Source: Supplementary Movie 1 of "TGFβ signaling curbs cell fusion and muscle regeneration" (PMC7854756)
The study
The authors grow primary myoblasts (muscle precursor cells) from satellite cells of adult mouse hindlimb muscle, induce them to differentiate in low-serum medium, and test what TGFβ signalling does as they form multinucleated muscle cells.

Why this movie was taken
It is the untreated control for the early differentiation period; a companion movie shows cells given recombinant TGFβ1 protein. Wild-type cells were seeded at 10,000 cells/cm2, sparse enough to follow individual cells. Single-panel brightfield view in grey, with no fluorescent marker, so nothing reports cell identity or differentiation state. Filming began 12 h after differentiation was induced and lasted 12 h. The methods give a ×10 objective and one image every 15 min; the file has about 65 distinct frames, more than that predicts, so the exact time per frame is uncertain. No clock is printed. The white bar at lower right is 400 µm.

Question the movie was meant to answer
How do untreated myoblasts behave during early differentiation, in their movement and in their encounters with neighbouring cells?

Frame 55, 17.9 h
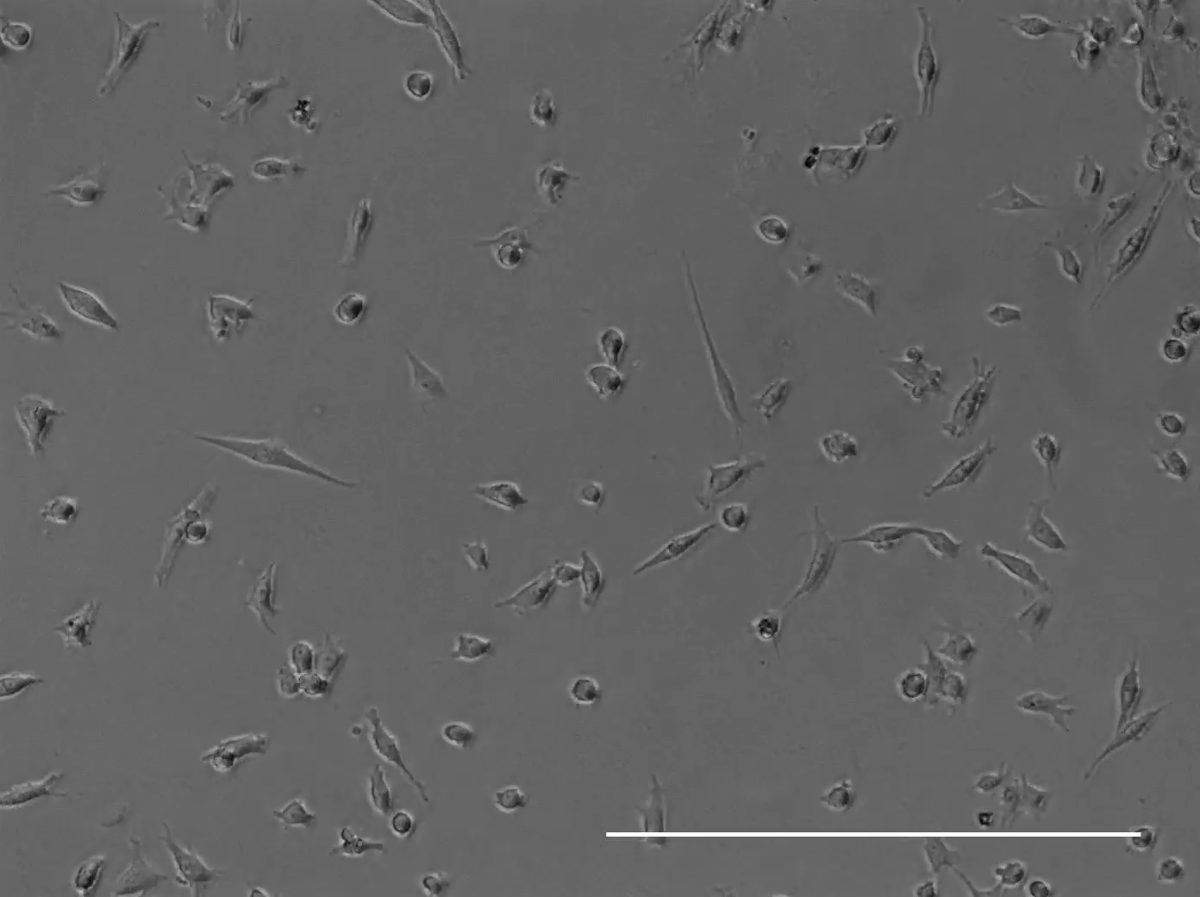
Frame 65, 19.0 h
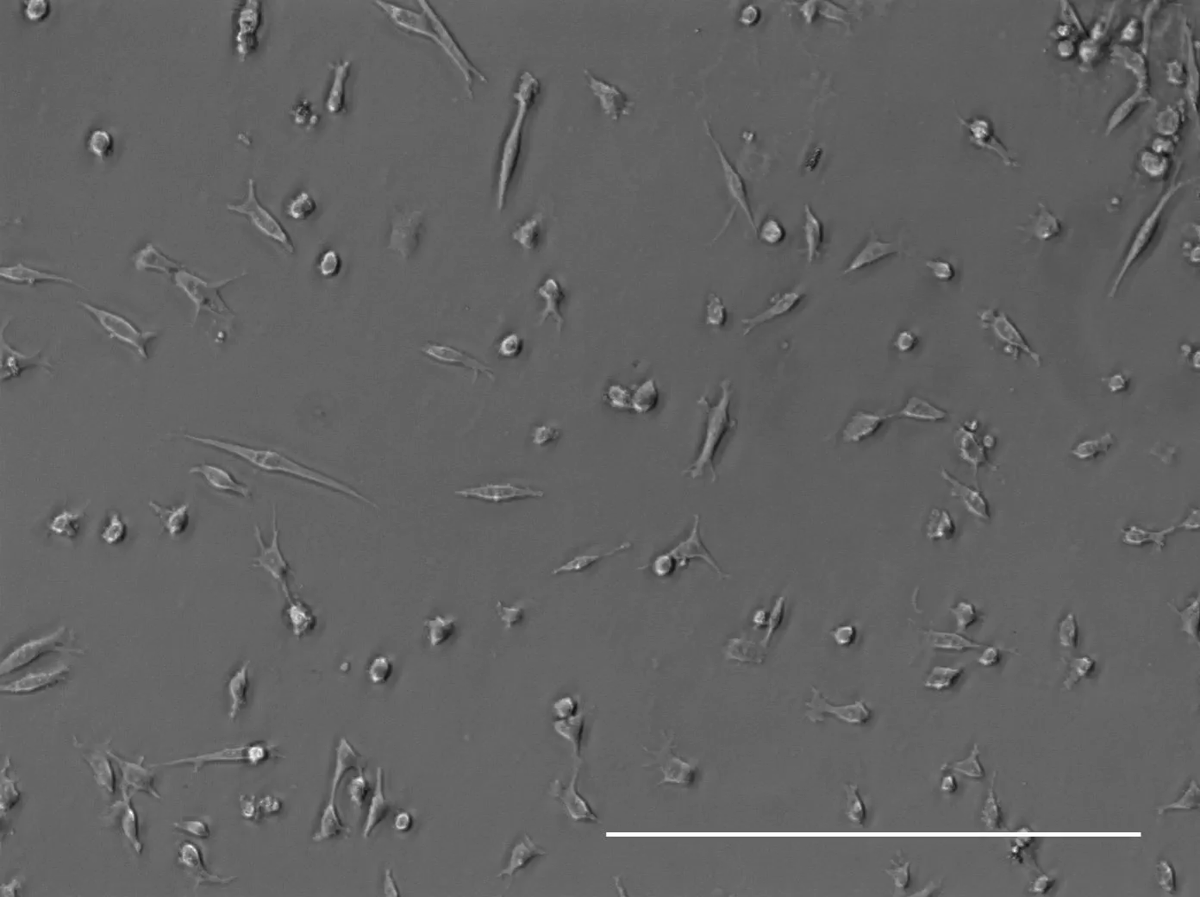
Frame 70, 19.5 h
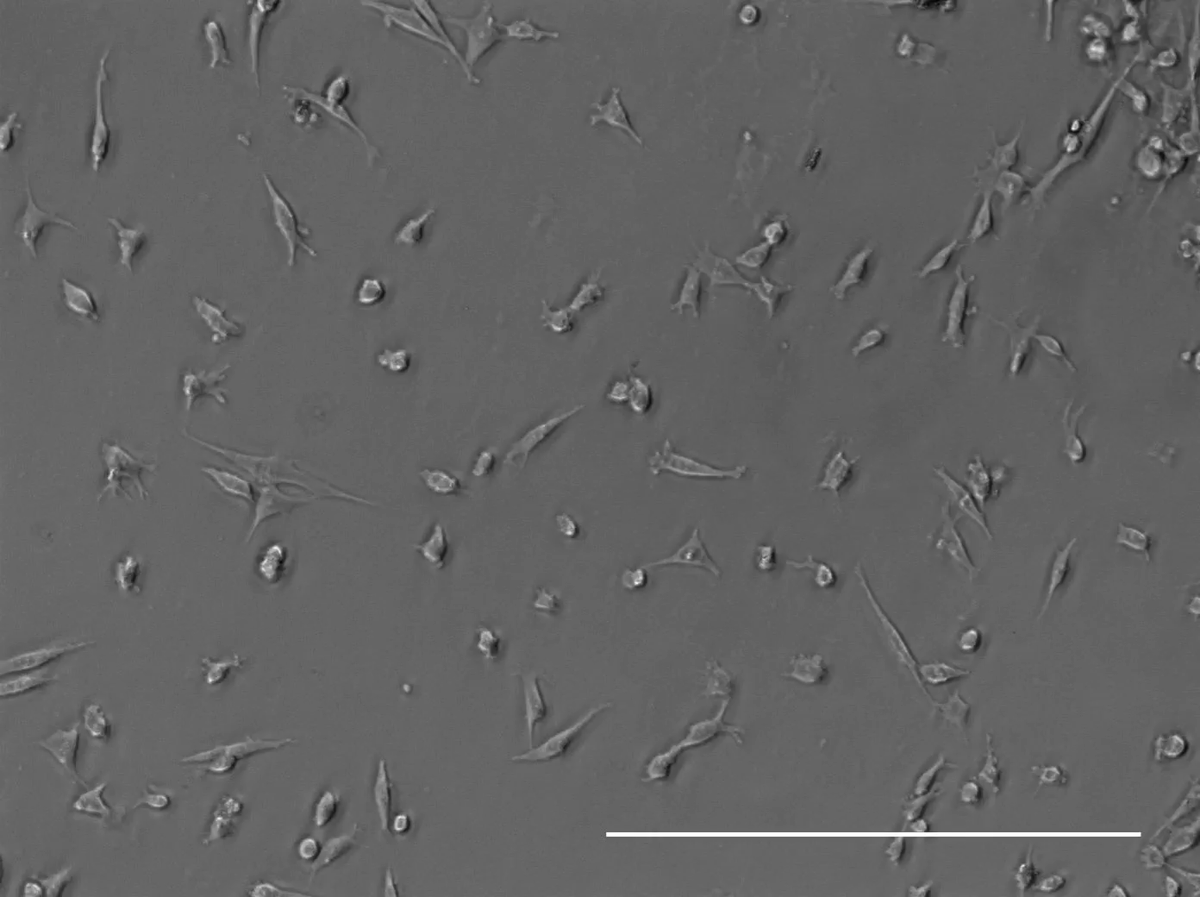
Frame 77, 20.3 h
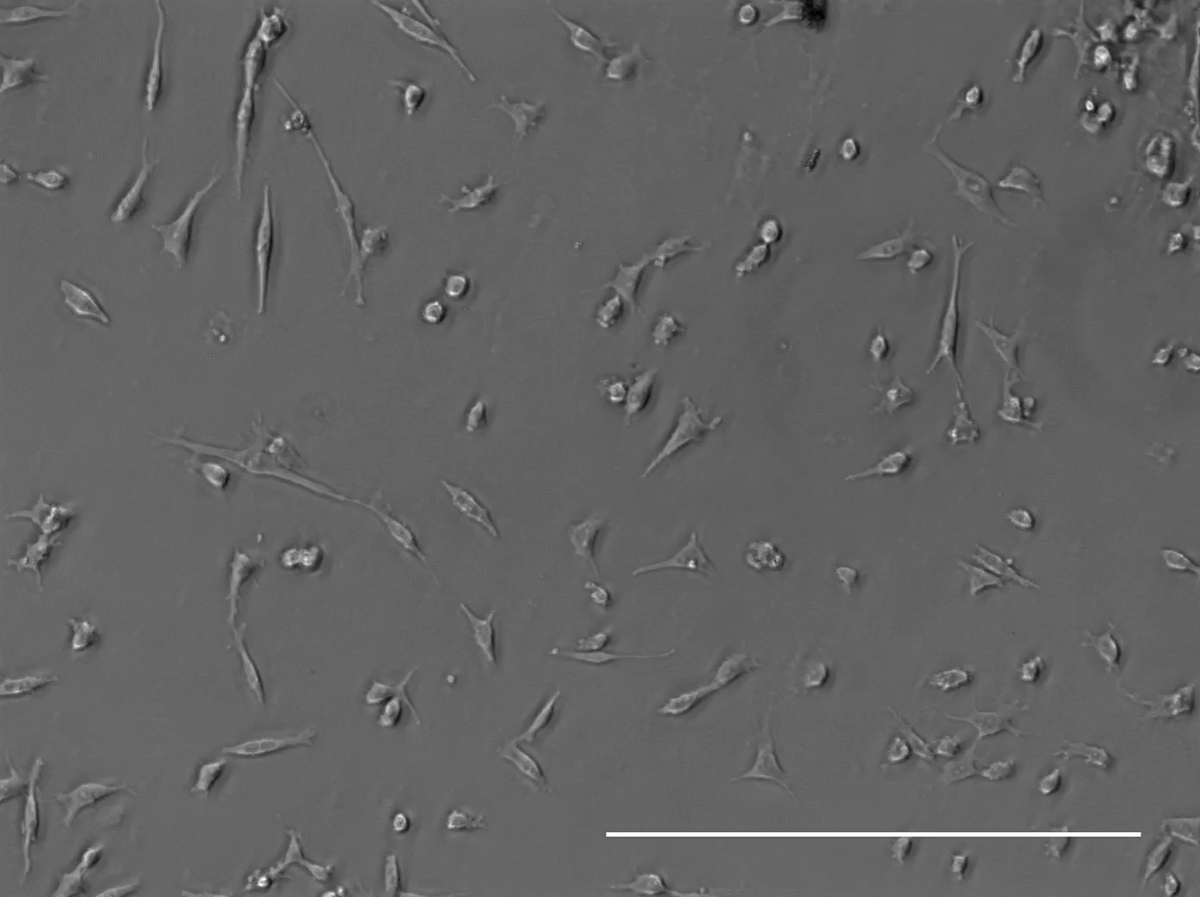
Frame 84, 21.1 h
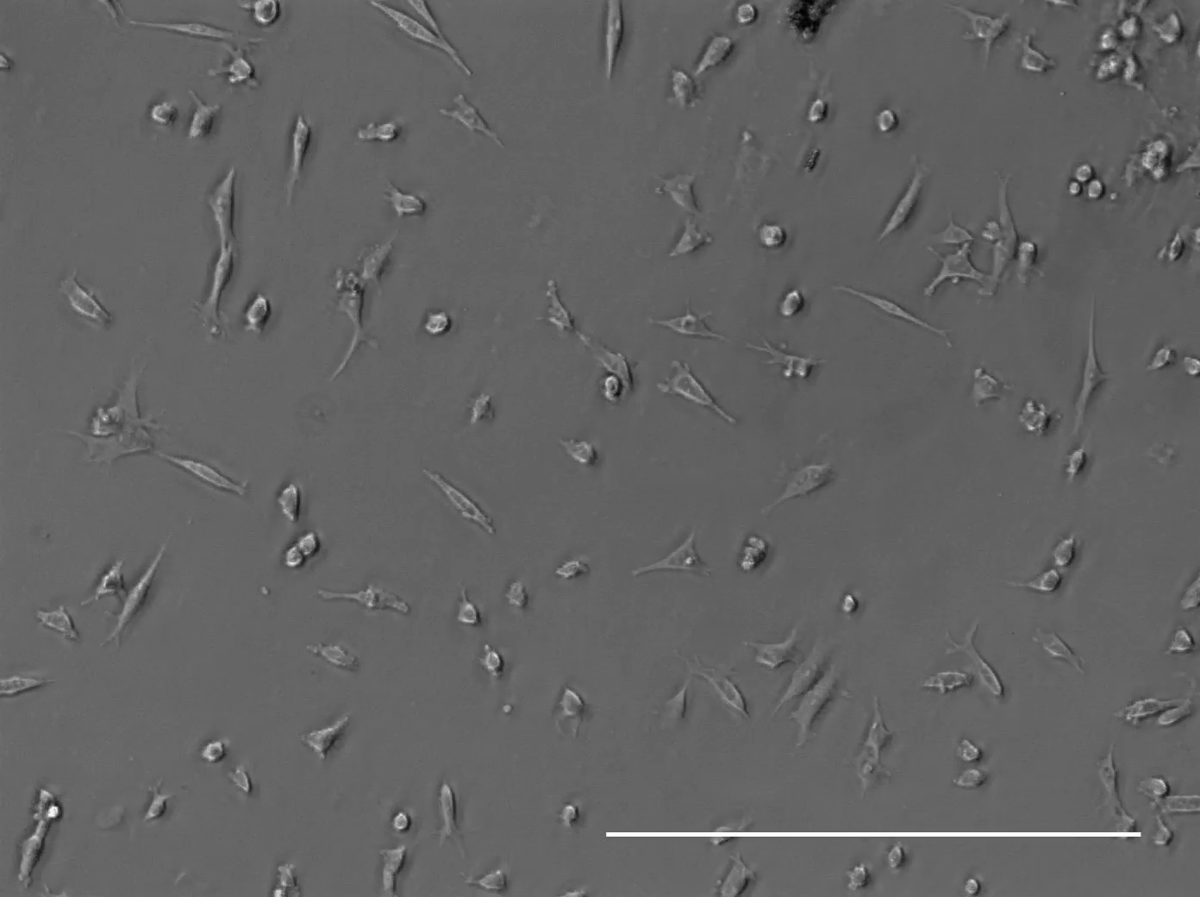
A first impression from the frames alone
A granular clump appears to be picked up, carried and passed between successive elongated myoblasts. Seen: a distinctive granular body keeps its place from about 17.9 to 19.9 h. A slender cell then stretches out from it. When that cell shortens (20.5-21.1 h), the clump travels down with it by roughly 120 µm. At about 21.9 h a similar clump lies against a different, longer spindle. By 22.3 h it is some 50 µm further up and keeps that place until about 23.2 h. A forked spindle reaches it at 22.7 h, two slender processes emerge from it at 23.2-23.5 h, and by 24.0 h it has moved down again. The notes treat these as separate events, but they fit one object meeting several cells. Similar dark granules also lie on or beside cells in this area earlier, including on the crossing spindles at about 16.8 h. Inference: anchored spindles may grip and drag a dying or dead cell, handing it on without engulfing it, or one debris-laden living myoblast may alternate between compact and bipolar forms. Known from other work: C2C12 myoblasts can engulf apoptotic cells [PMC12897927]. Serial carriage by elongating myoblasts would be a different behaviour, possibly linking shape change to clearance. Identity across images is probable, not proven.

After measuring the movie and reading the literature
Muscle precursor cell tows a debris clump
In one event in a dish of young mouse muscle cells, a clump that looks like dead-cell debris sat still for over two hours, came to lie on the trailing arm of a passing cell, moved about 130 micrometres with it, and then may have ended up on or inside a second cell.

The film shows untreated mouse myoblasts early in differentiation. The first reader suggested that a granular clump is carried and passed between several elongated cells. I keep a narrower claim: one tow by one elongated cell, then one probable acquisition by a second cell. Of two free bodies followed in this film, one was towed; the other, a small speck, was touched by cells and stayed.

Two tests limit it. Automatic matching could not prove identity during the tow, because it slipped at f72 and unrelated cells matched as well. No marker shows that the clump is dead or engulfed, so those tests cannot be run.

The clump's history begins before the claimed start. A compact moving cell bearing dark granules (f29-39) meets another, and as they part a bare cluster of refractile spheres is left by f53. It rests within about 3 px at f53-63 and f65-70, although cells come close at f63-68. A focus change at f63-65 alters its look.

At f70-72 a slender cell lies against it. As that cell crawls downward, its rear process runs through or beside the clump, which follows: about 49 µm from f75 to f82 and about 133 µm by f84, by hand-seeded centroids. A nearby speck kept its place within about 7 µm, so the stage did not cause this. The last step is inferred: the old site is empty and a like clump sits on the same cell's upper end.

At f84-87 a second cell meets and overlaps the clump, and a compact granular cell remains as the towing spindle moves off. That body then moves by itself and shows two opposite processes at f103-106, as a living cell laden with debris would. The 'different spindle' at 21.9 h is probably the towing cell again. No spindle-to-spindle handover is confirmed.

Of three other movies opened, Movie 3 has one likely repeat (about 110 µm, by eye, possibly a living cell), Movie 2 an ambiguous case, and Movie 4 was not scored. No rate or TGFβ effect is claimed.

In the source paper, Fig. 4 and keyword reading of text and supplements show motility, contacts and TUNEL counts, not debris handling; supplementary figure pages were not viewed. C2C12 myoblasts taking up dead cells and glia passing dying cells on are known. What is left is one modest new example. Stickiness is enough to explain the tow; mechanism and clearance are untested.

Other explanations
(a) One debris-laden living myoblast throughout. Likely for f87-111 (0.75 for that part), from the symmetrical processes at f103-106; unlikely for f53-82 (0.1), when the clump is process-free and static.
(b) Unrelated clumps at different times. About 0.2; steps of about 84 µm (f82-84) and 49 µm (f92-94) are unbridged, and automatic matching cannot exclude it. Against: at f84 the old site is empty and a like clump is on the same cell's upper end.
(c) The f87 body is simply the second cell and the clump was lost or dispersed. About 0.2; not excluded in single-plane brightfield.
(d) Drift, focus or repeated frames. Rejected for the tow by the speck and by using distinct images, though focus changes the clump's look at f63-65.
(e) Active gripping for clearance rather than stickiness. About 0.1; not distinguishable here.

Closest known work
Nearest in cell type: PMC10684882 (opened). C2C12 myoblasts engulf apoptotic and necrotic thymocytes, less so after differentiation. Same: myoblasts take up dead cells. Differs: flow cytometry and fixed images in the passages read; no towing or handover.
Nearest in behaviour: PMC10820749 (opened). Zebrafish Müller glia pass dying cells to microglia and apparently to neighbouring glia. Same: dead-cell cargo changes hands. Differs: tissue, labels, in vivo.
PMC12897927 (opened by keyword): fusion versus phagocytosis in C2C12; no transport passage returned.
PMC6364505 (abstract only): Dictyostelium cells pick up and carry microparticles by unspecific adhesion.
From memory, unverified: fibroblasts collecting gold particles in phagokinetic tracks; zebrafish epithelial arms pushing apoptotic particles.
Left as new: one unlabelled example of a primary myoblast towing probable debris over about 130 µm with a probable takeover.

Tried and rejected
Greedy granularity tracking jumped to a neighbour at f65. Adjacent-frame template matching held at rest but slipped at f72, and unrelated cells matched equally well, so it cannot prove identity in the tow; hand-seeded centroids were used. The dust ring and double dark mark failed as drift references. The speck at (220,337) is usable only up to f82, before cells cover it. A possible pick-up of that speck at f84-94 was left unresolved. Serial passing between several spindles was rejected: 0 confirmed spindle-to-spindle handovers. Not done: a count of all free debris and cell contacts in each movie, so no rate and no comparison with TGFβ1 is claimed.

